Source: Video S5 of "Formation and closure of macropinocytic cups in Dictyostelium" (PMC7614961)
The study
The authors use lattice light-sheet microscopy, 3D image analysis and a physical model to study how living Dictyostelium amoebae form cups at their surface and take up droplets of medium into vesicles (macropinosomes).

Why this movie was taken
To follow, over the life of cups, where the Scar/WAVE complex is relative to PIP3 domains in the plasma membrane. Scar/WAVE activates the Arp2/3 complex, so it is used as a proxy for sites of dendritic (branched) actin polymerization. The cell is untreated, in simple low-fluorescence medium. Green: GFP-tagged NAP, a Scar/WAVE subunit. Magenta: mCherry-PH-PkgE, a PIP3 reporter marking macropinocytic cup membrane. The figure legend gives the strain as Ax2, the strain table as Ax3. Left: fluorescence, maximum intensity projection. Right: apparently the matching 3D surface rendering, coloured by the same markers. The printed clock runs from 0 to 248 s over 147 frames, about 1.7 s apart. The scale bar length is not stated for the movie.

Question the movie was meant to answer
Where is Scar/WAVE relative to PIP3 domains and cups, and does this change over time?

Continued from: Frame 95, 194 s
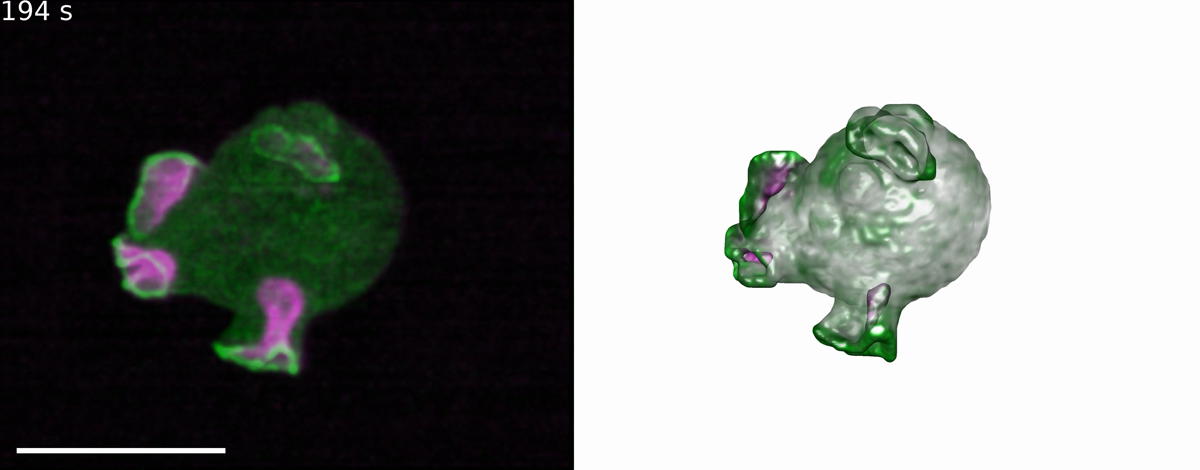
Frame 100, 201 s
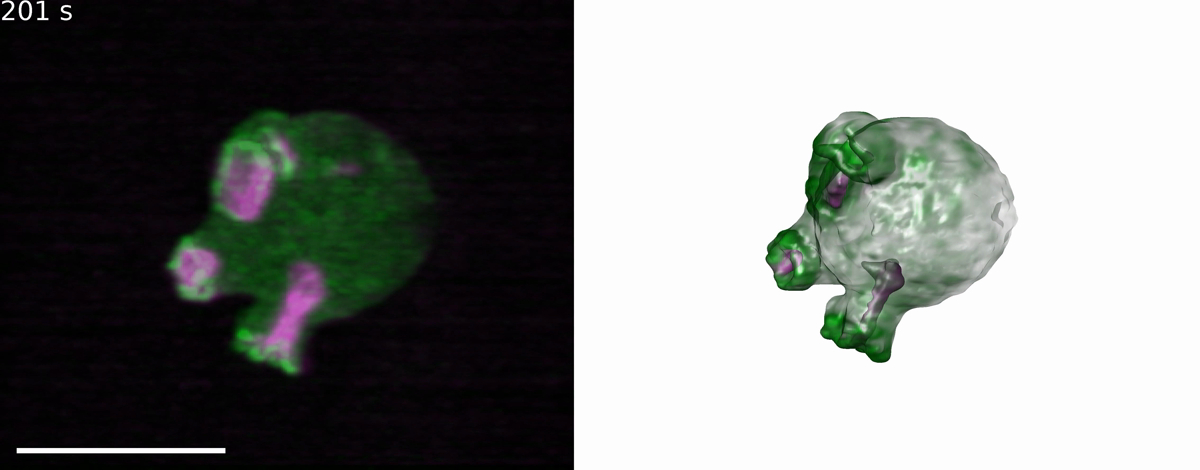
The cell gains about 7 s before the clock holds at 201 s and the viewpoint turns, so the later shifting and overlap of its cups are not behaviour. In those seconds it remodels its cups unevenly. The upper ridge recovers: a PH-PkgE streak is clear by 198 s and a compact domain edged by NAP by 201 s, while the rest of the ridge loses its sharp NAP outline. The fall in PIP3 there was therefore reversible, perhaps because Ras and PI3-kinase signalling rebuilds where Scar/WAVE persists.

At the tapered end, the cup on the tip resolves by 201 s into a bright PIP3 pocket and a dimmer, NAP-edged compartment beside it, so its domain is probably dividing or losing PIP3 on one side.

In the flared cup, the inner pocket slims by about a fifth but stays about 1.4 times as wide as its neck. NAP stays on the ruffled lip and sparse along the PIP3-lined funnel in every view, so this separation is not a projection effect. Sealing is not visible.

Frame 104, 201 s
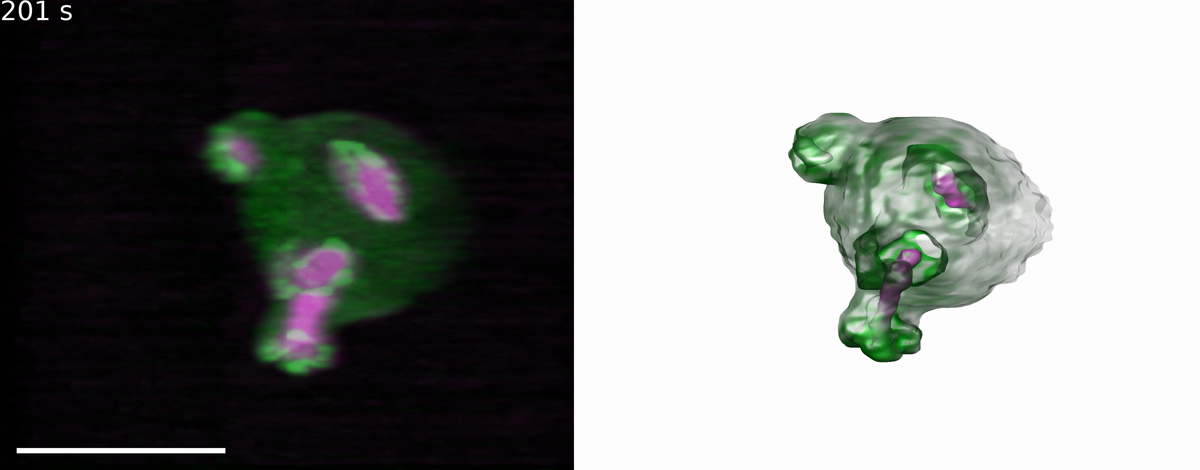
The cell is still held at 201 s while the viewpoint turns, so the apparent merging of the lower cups is overlap. This view shows that it maintains at least four separate PIP3 domains, each with its own Scar/WAVE border. The upper ridge's small PIP3 domain sits on its own knob-like projection, with cytoplasm between it and the larger domain. That larger domain is now seen obliquely as an oval, with its NAP rim looking thickest at one end; angle or real asymmetry could explain this.

The tip cup, turned towards us, holds a bright PH-PkgE domain bordered by NAP at an open mouth. The dimmer compartment is largely overlapped by it and by the flared cup, so its shape cannot be judged here. In the flared cup, NAP still marks the several-lobed lip and not the PIP3 tube behind it.

A faint PH-PkgE streak in the cell body shifts much less than the near-side cups, which suggests it lies deep, perhaps a macropinosome losing PIP3.

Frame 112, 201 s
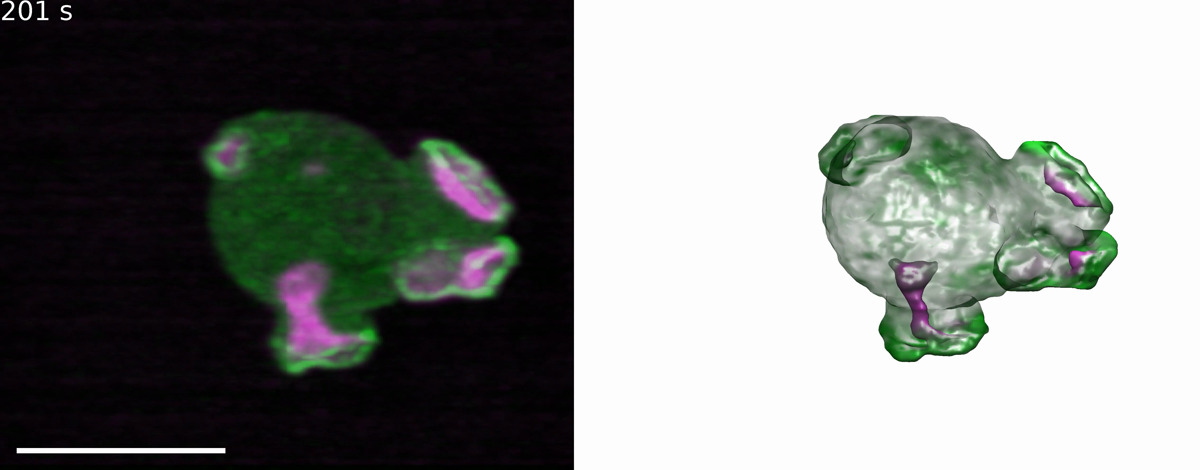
The cell is still held at 201 s while the viewpoint turns, so the apparent separation of the lower cups and the bending of the PIP3 tube are not behaviour. In the flared cup, now in profile, one PIP3-lined funnel runs from the NAP-edged lip through a neck to a rounded pocket inside the body. The pocket is clearly wider than the neck here. Its apparent width changes as the view turns, so it is probably somewhat flattened. Scar/WAVE is again confined to the lip.

The larger upper domain has NAP along its outer rim and PH-PkgE on the floor behind it, at the end of a projection, so it is a raised cup.

In the tip cup, one NAP border surrounds both the bright domain and a rounded hollow weakly lined by PH-PkgE, so that hollow is a compartment of the cup. PIP3 may be falling there while Scar/WAVE persists, but whether the two spaces connect is unclear.

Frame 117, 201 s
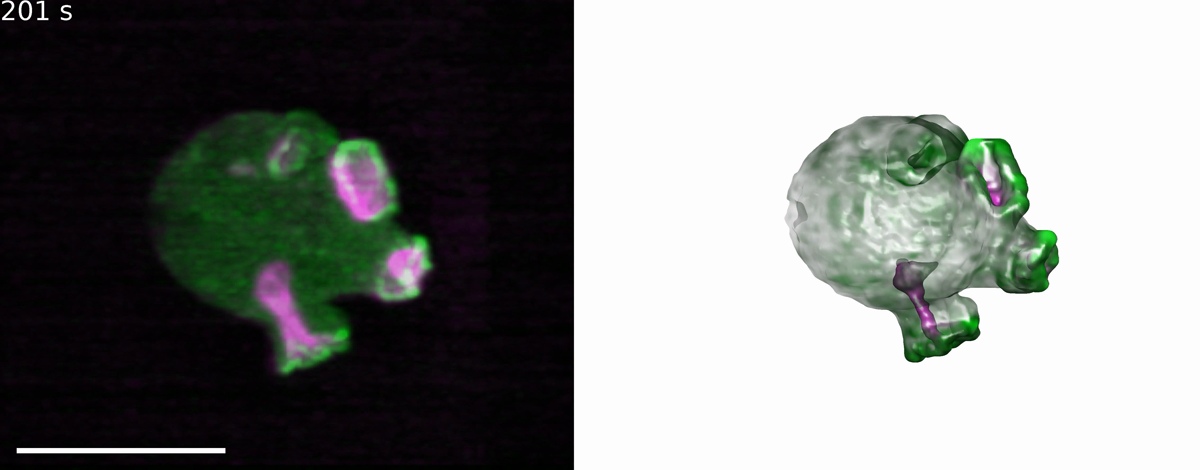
The cell is still held at 201 s while the viewpoint turns, so the apparent shortening of the tip cup and slimming of the PIP3 tube are not behaviour.

Its larger upper domain, turned towards us, is an open cup: NAP forms an almost complete oval collar around a PH-PkgE-lined hollow. The ridge's small domain has a NAP ring too, so the complex can surround small PIP3 patches as well as large ones.

In the tip cup, bright PIP3 lies just behind the outer NAP lip, with the weakly lined hollow beside it. The two overlap as the cup turns, so at some angles they look like a single domain. Whether they connect is unresolved.

The flared cup's inner pocket narrows with rotation, supporting a flattened shape. The faint PH-PkgE streak stays near the body's centre while the small cup sweeps past it, strengthening the case for an internal vesicle.

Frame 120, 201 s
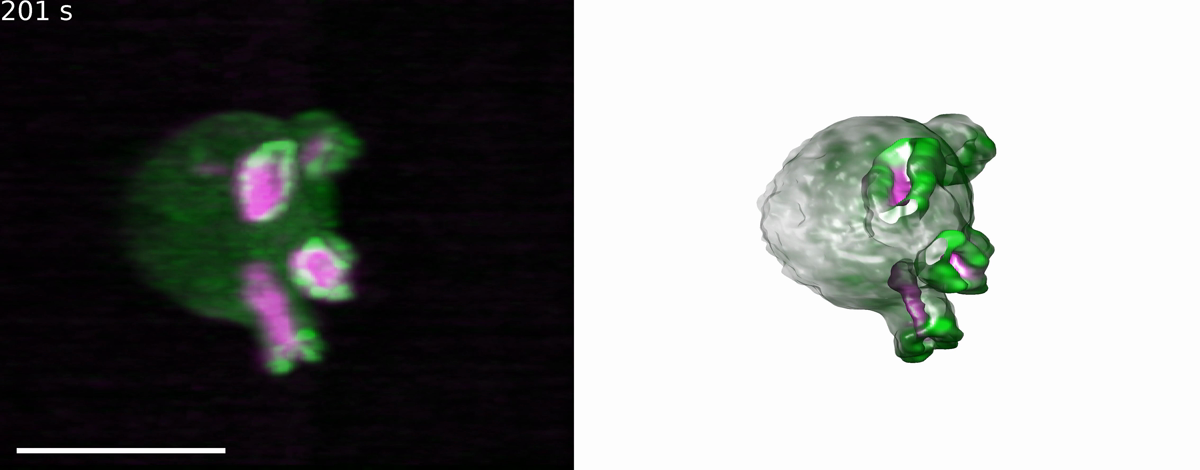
The cell is still held at 201 s while the viewpoint turns, so the apparent crossing of its two upper cups and the straightening of the PIP3 tube are not behaviour. The ridge's small cup slides past behind the larger one and emerges in profile on its own projection. PH-PkgE sits on its inner side and NAP over its outer part, so it is a separate, Scar/WAVE-capped cup on another face of the cell.

In the larger cup, PH-PkgE is concentrated towards one end of the hollow while the NAP collar continues around the other end, where PIP3 is weaker. The lip may therefore reach beyond the strong PIP3 there, although a tilted floor could look similar.

The tip cup now shows a bright PIP3 hollow ringed by thick, lobed NAP; its weakly lined compartment is hidden rather than lost. In the flared cup, NAP along the lip looks like separate tufts from this angle, perhaps the crests of one scalloped rim seen edge-on, while the PIP3 tube remains NAP-poor.

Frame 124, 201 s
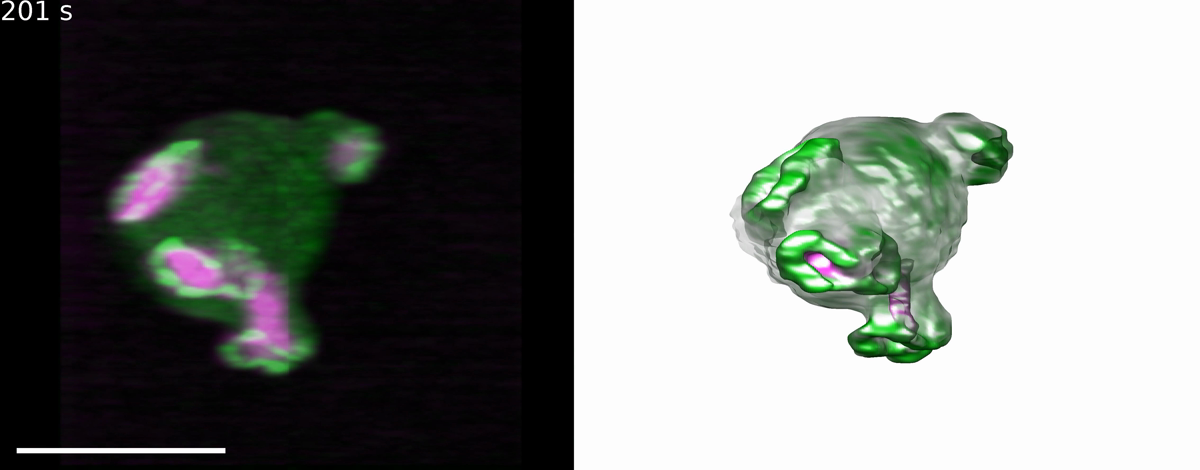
The cell is still held at 201 s while the viewpoint turns, so the crossing of the tip cup over the PIP3 tube and the flattening of the upper cup are not behaviour. The flared cup's mouth now opens towards us, and its NAP tufts join into a nearly continuous, scalloped ring, so they belong to one lip. PH-PkgE is weak inside that ring but strong in the tube behind it; the Scar/WAVE-bearing lip therefore probably flares beyond the strongest PIP3. In other work, too, the PIP3 domain ends just short of the lip (PMC7616836).

In the larger upper cup, a PIP3-poor, NAP-rich end is still visible at this oblique angle, but a tilted floor could produce it as well as a real offset. Its PIP3 floor looks shallow beside the flared cup's tube, so the cups differ in depth.

In the tip cup, the weakly lined compartment reappears, with NAP between it and the bright domain, perhaps a shared wall; any connection remains unproven. The faint body streak re-emerges after the larger cup sweeps past, again favouring an internal vesicle.

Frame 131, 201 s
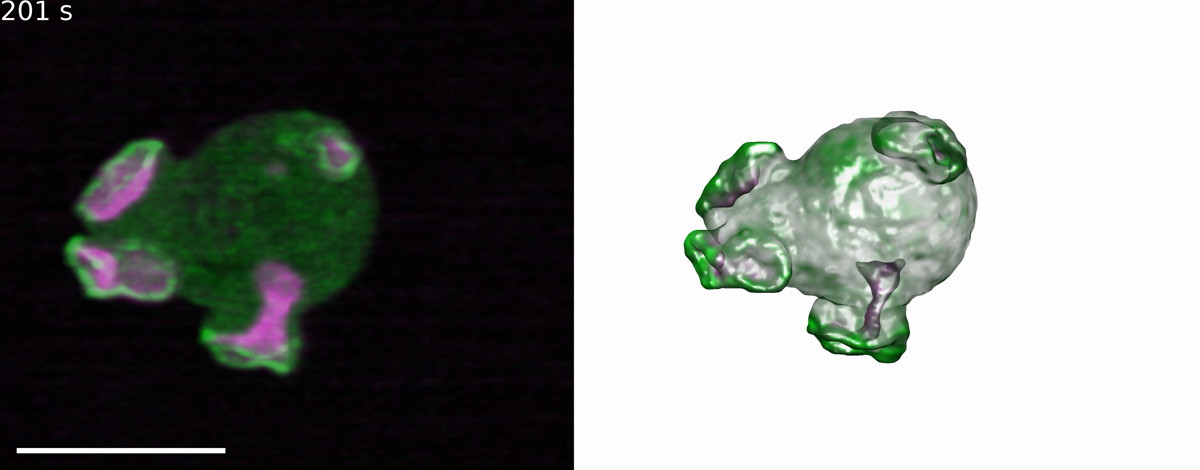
The cell is still held at 201 s while the viewpoint turns, so the widening gap between the lower cups and the narrowing of their bright domains are not behaviour. The tip cup's faintly PIP3-lined compartment, now clear of the flared cup, is a broad oval with NAP along its whole exposed edge, continuous with the border of the bright domain. Scar/WAVE therefore follows the shared outline despite very different PH-PkgE signals. Edge-on membrane may exaggerate the contrast, and a connection remains unproven.

In the larger upper cup, strong PH-PkgE now runs nearly the full length of the body-facing side, with weaker signal towards the outer NAP lip. The PIP3-poor end seen from earlier angles was thus largely floor and lip viewed obliquely.

The flared cup again shows a narrow neck and wider, NAP-poor pocket. The ridge's PIP3 domain turns towards us inside a NAP ring. The body streak becomes a compact spot, so its length was probably axial blur, consistent with a small vesicle.

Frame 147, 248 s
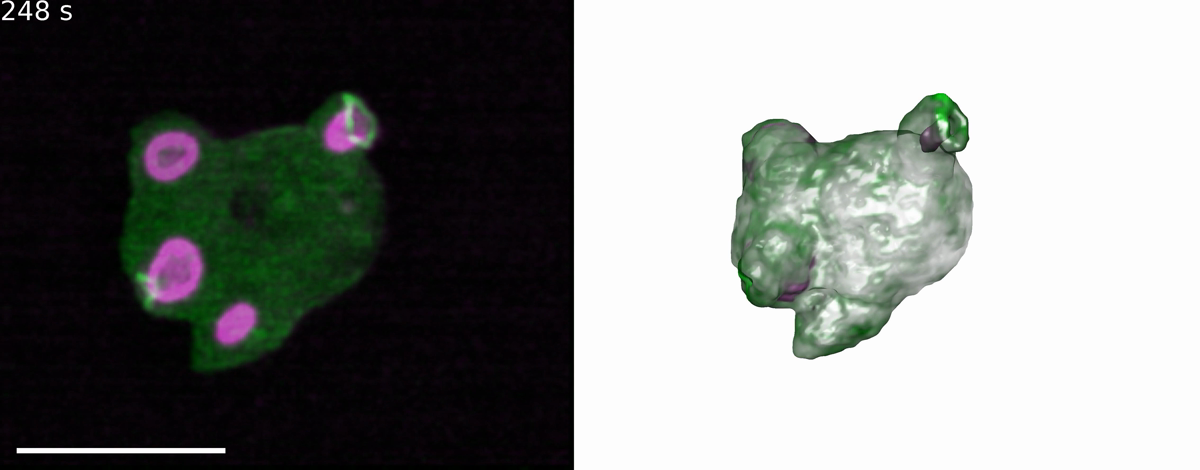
The cell makes one macropinosome by a cup's base and then closes three cups at their lips within about 10 s. First, the flared cup's tube breaks from its lip between 204 and 208 s, and the freed PIP3 pocket fades into the background by 225 s, probably a sealed macropinosome losing PIP3. NAP stays on the lip and is absent at the break. Other work proposes that actin growth at the lip stretches the membrane until the base pinches off (PMC7616836). The PIP3 left at the lip spreads into a new bowl, which narrows to a small mouth by 238–241 s and becomes a NAP-free oval by 248 s. One cup thus probably yields two macropinosomes.

The tip cup's two compartments become one broad hollow by 231 s, so they were probably connected. The larger upper cup loses its NAP rim by 241 s, and the flared and tip cups by 245–248 s, apart from a remnant beside the tip vesicle. In all three, Scar/WAVE leaves while PIP3 stays bright.

The ridge cup nearly loses PIP3 by 208–211 s while its NAP ring widens, then regains it by 228–231 s, so PIP3 loss alone does not mean abortion. The upper cup's PIP3 dips and recovers over the same seconds. The ridge cup remains NAP-edged and apparently open.

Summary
This Dictyostelium amoeba drinks by forming PIP3-lined cups whose lips carry Scar/WAVE, where branched actin probably pushes the membrane outward and then inward over the mouth. At 0 s two large cups were already open. By 26 s one mouth had narrowed within its NAP collar, while the other cup had sunk into two lobes. NAP largely left the first cup by 30–36 s and the second by 40 s, and PH-PkgE-lined compartments, probably sealed macropinosomes, rounded up and faded one after another from about 47 s. Until about 120 s the cell made mainly small, short-lived NAP-rich protrusions. New PIP3 domains then appeared on NAP-rich projections (124–154 s). Some structures retracted, while others became cups by 174–201 s. The flared cup apparently sealed a pocket from its base at 204–208 s and then closed at its lip. By 248 s it and two other cups were PIP3-bright and almost free of NAP, while the ridge cup still had a NAP border. Without labelled medium, sealing remains inferred.

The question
Scar/WAVE borders the PIP3 domain along the cup lip and is sparse on the deeper PIP3 membrane. This is clear at 0, 26 and 201 s, when rotation separates rim from base. The pattern changes with cup age: NAP can be detected a few seconds before PIP3 (117–120 s against 124–127 s), edges the open cup, and follows the narrowing lip (0–26 s). When a cup closes at the lip, NAP leaves before PIP3 (30–40 s and 238–248 s); when a pocket leaves from the base, NAP stays on the lip (204–208 s). In failing structures PIP3 goes first. Scar/WAVE also assembles without a detectable PIP3 domain. The movie answers the spatial question clearly and the timing partly, because the first cups' initiation was missed, weak early PIP3 could go undetected, and this is one cell. NAP also reports Scar/WAVE, not actin itself.

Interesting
First, one cup can probably yield macropinosomes by two routes. The flared cup's pocket deepened with little local NAP and separated at its neck while the lip stayed open (181–208 s); the lip closed later. A review describes both routes and proposes that actin growth at the lip raises membrane tension that closes the base from a distance (PMC7616836); formins, placed near the base in that work, may contribute. I am fairly sure of the two separations, less of the force; fluid dye with a membrane marker would test sealing, and tension measurements with formin and Arp2/3 perturbation would test the mechanism.

Second, separate cups lost NAP within about 10 s of each other, in sequence, at 30–40 s and 238–248 s. This could reflect a cell-wide signal, such as membrane tension, or chance. I am unsure, with two episodes and one exception, the ridge cup. Timing statistics across many cells and osmotic or tension perturbation would help.

Third, the ridge cup lost PIP3 twice, partly at 188–194 s and almost wholly at 208–211 s, and regained it each time where NAP persisted. Scar/WAVE may preserve a cup template while Ras and PI3-kinase signalling fluctuates. The second dip coincided with a smaller one in the upper cup, so a shared cause is possible. The recoveries are clear, the cause is not; imaging active Ras with brief PI3-kinase inhibition could test it.

